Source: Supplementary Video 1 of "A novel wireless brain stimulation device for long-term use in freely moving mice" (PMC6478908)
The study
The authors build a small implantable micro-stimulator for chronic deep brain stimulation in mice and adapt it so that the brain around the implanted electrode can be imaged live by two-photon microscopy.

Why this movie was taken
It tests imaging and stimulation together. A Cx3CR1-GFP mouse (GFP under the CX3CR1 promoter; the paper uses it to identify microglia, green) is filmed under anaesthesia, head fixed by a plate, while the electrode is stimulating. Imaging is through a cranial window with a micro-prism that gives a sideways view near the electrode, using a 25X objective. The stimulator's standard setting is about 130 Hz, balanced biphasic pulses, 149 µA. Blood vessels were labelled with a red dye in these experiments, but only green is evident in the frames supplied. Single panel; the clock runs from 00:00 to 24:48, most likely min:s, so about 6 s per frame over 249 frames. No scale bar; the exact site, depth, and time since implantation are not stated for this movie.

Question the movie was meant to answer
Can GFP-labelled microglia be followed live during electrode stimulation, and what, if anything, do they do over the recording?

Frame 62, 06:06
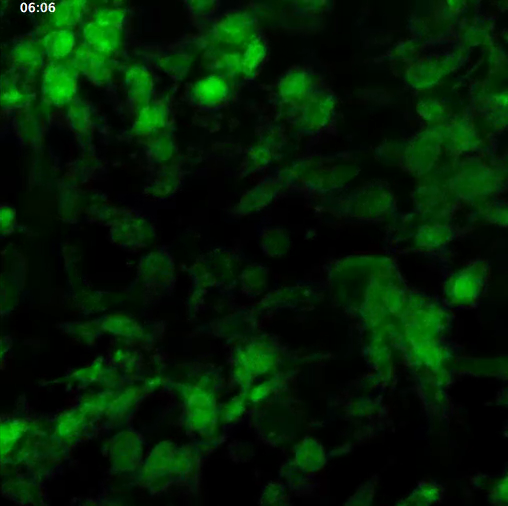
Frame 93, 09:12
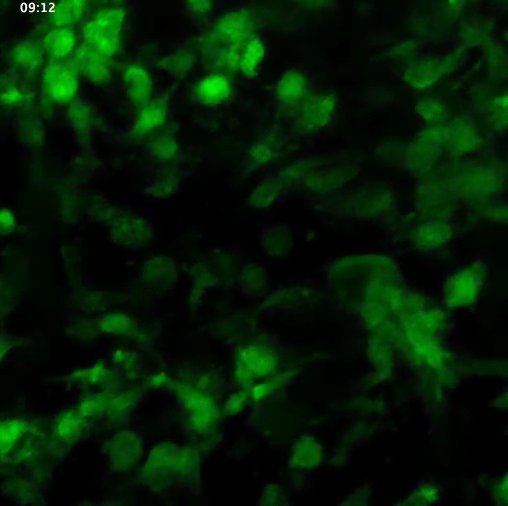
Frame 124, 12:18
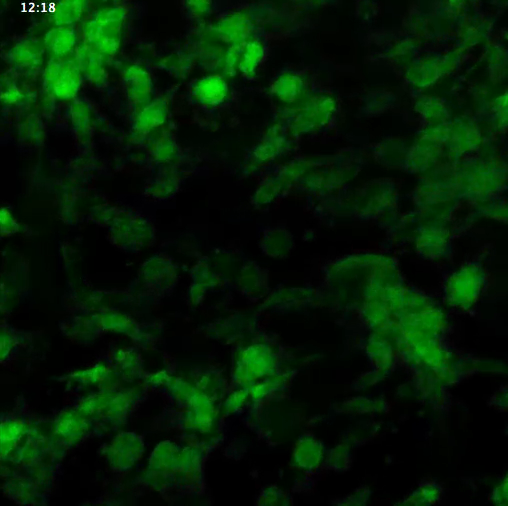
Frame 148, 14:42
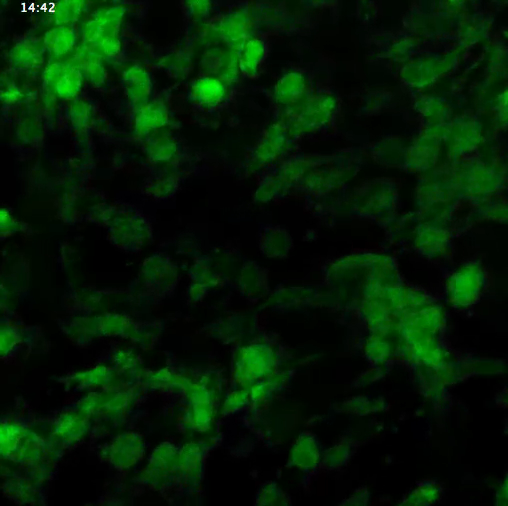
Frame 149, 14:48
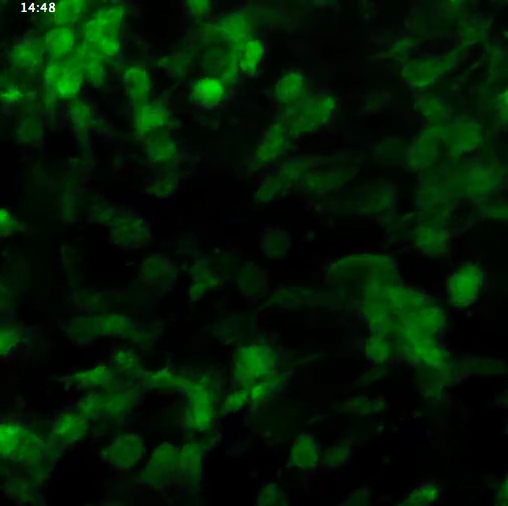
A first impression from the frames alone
Border cell leads with a process, brings its body in over several minutes, then stops and rounds. Seen: only a sliver shows at 06:06. A thin process is in the field by 09:12, the visible area grows through 12:18 and 14:42, the front sharpens until about 15:42, and the cell then thickens into a stable triangle until 24:48. Its neighbours stay in place, so drift is a poor explanation. Established: microglial processes move much faster than microglial bodies. Inference: this is either spreading of an off-field cell or rapid crawling by a recruited macrophage. The clear arrest suggests it reached a contact, a barrier or the end of a cue. It is the clearest directed behaviour in the movie.

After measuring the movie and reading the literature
Edge immune cell spreads, brightens in view, stops
Near a stimulating brain electrode, one green-labelled immune cell already touching the picture's left edge spread a faint sheet forward, filled that area with bright material over about ten minutes and then held its front still, which resembles a crawling step known from reactive brain immune cells but could also be spreading in place.

What cannot be tested comes first. There is one movie, one half-visible cell, one plane, no nuclear label and no recording without stimulation. So neither true crawling, nor its cause, nor an effect of stimulation can be proved.

What is seen, in 1 of 1 cell at the left border, is a real change. Its visible area grows from nothing at frame 65 to about 750 px at frame 193 and holds. It has the largest brightness change in the field over that period. Whole-field drift is below half a pixel, and other regions keep their sharpness and intensity. A faint sheet comes first and bright bulk follows. The brightness maximum, first pinned at the border, ends inside the picture, and the lower edge moves up.

Several measurements go against the first reader, or against crawling. The cell is at the border from frame 1 and fades to a minimum near frame 62. The early tip is shaped by a compression block. Most of the bright front's advance is one jump that overlaps an image refresh at frame 149, although growth continues before and after it. The front does not sharpen, and the cell stays triangular and still touches the border. The apparent emptying at the rear is partly a blank margin left by registration. Few other bright peaks travel: 3 of 55 shifted 15 px or more over frames 62-148, and many such shifts may be tracking switches. This event should not be generalised to the field.

The halt is real for the front, at about frames 155-165. In-plane contact with the flat cell was tested and not seen: a dark gap of roughly 20 px remains. A barrier, a fading cue or contact out of plane is untested. GFP does not separate microglia from macrophages.

The source paper reports none of this. Its text cites the movie only as a demonstration, Fig. 4f is static and Fig. 5d is fixed tissue. The nearest known result is PMC12782555, where reactive cells in prion-infected slices extend processes, shift the soma along one and pause. Leading processes before migration are also known in vivo after laser lesions, and slow soma migration near electrodes over days.

My reading is a crawling step by an already present reactive cell, 48%, against spreading in place, 34%, and motion in depth, 15%. What is left as new is only the setting and the fine time steps, for one cell. Interest is low.

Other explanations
1. Spreading or reshaping of a mostly off-field cell (34%). For: present at the border throughout and still touching it at the end; rear dimming confounded by the blank margin. Against: the maximum settles inside the field while visible signal and area have plateaued.

2. Motion of this cell in depth (15%). For: single plane, soft halo before the bright body, brightening after the outline stops, visible signal more than doubling. Against: front and lower-edge widths show no trend, where a simple focus shift might sharpen them; other regions keep intensity and sharpness; the lower edge retreats as the front advances. Not excluded.

3. Drift or registration (<2%): shift 0.35 px or less; late blank margin 1-2 px.

4. Compression (<2% for the whole event; likely shapes the frame 149-153 jump and the square tip). Growth occurs before and after the refresh.

5. Arrest by contact with the flat cell: tested, not seen in plane. At frames 158-248, in the row band y 326-336, the level-15 front is at x=40-41 and the neighbour edge at 59-66, with a dark valley of 2-6 levels. Contact off-plane, a barrier or the end of a cue is untested.

6. Recruited macrophage or resident microglia: untested; GFP alone cannot tell.

7. Stimulation as cause: untested; no control movie.

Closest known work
NEAREST: PMC12782555 (opened). Reactive Cx3cr1-EGFP cells in acute slices of prion-infected cortex extend processes, the soma translocates along some while others retract, and cells pause from minutes to over an hour; mobile cells average 13-19 um/h. Same order of events; differs in slice, disease, 5-min frames, nuclear stain, many cells and visible neuron partners. What is left as new here: only the setting (living brain beside a stimulating electrode) and 6-s frames, for one cell.

PMC13476746 (opened): in vivo two-photon after laser lesion; leading process, then migration at about 3 um/h; unchanged without CCR2. Sampled every 4-6 h.

PMC11217463 (opened): microglial soma migration near implanted electrodes, 0.6-1.6 um/h (days 1 and 3), with or without ultrasound. Same kind of site, far coarser time.

PMC12947303 (opened): Cx3cr1-GFP microglia imaged during 10 Hz microstimulation, days 0-2; process movements relative to electrode and neurons.

PMC7250868 (opened): branch extension about 3 um/min, activated microglia, spinal cord slices.

PMC13365027 (opened): mobile microglia in aged slices.

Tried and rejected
Rejected as the whole cause: drift, registration, global focus, bleaching. Rejected as evidence: the frame 149-153 jump as a speed; x=2 dimming as proof of rear entry; the reader's front sharpening and first appearance at 06:06. In-plane contact as the cause of the halt was tested and not seen.

Method failures: half-maximum tracking merged crowded cells (only the isolated right-hand cell is used, frames 62-220, centroid within about 1.5 px). Peak tracking in a check excludes a 15-px border, so it does not include the target as a positive control, and some tracks switch peaks or merge (51-53 unique ends for 55-57 starts); it is only a rough comparison. The margin detector in a check missed most of the narrow blank margin; a check is used.

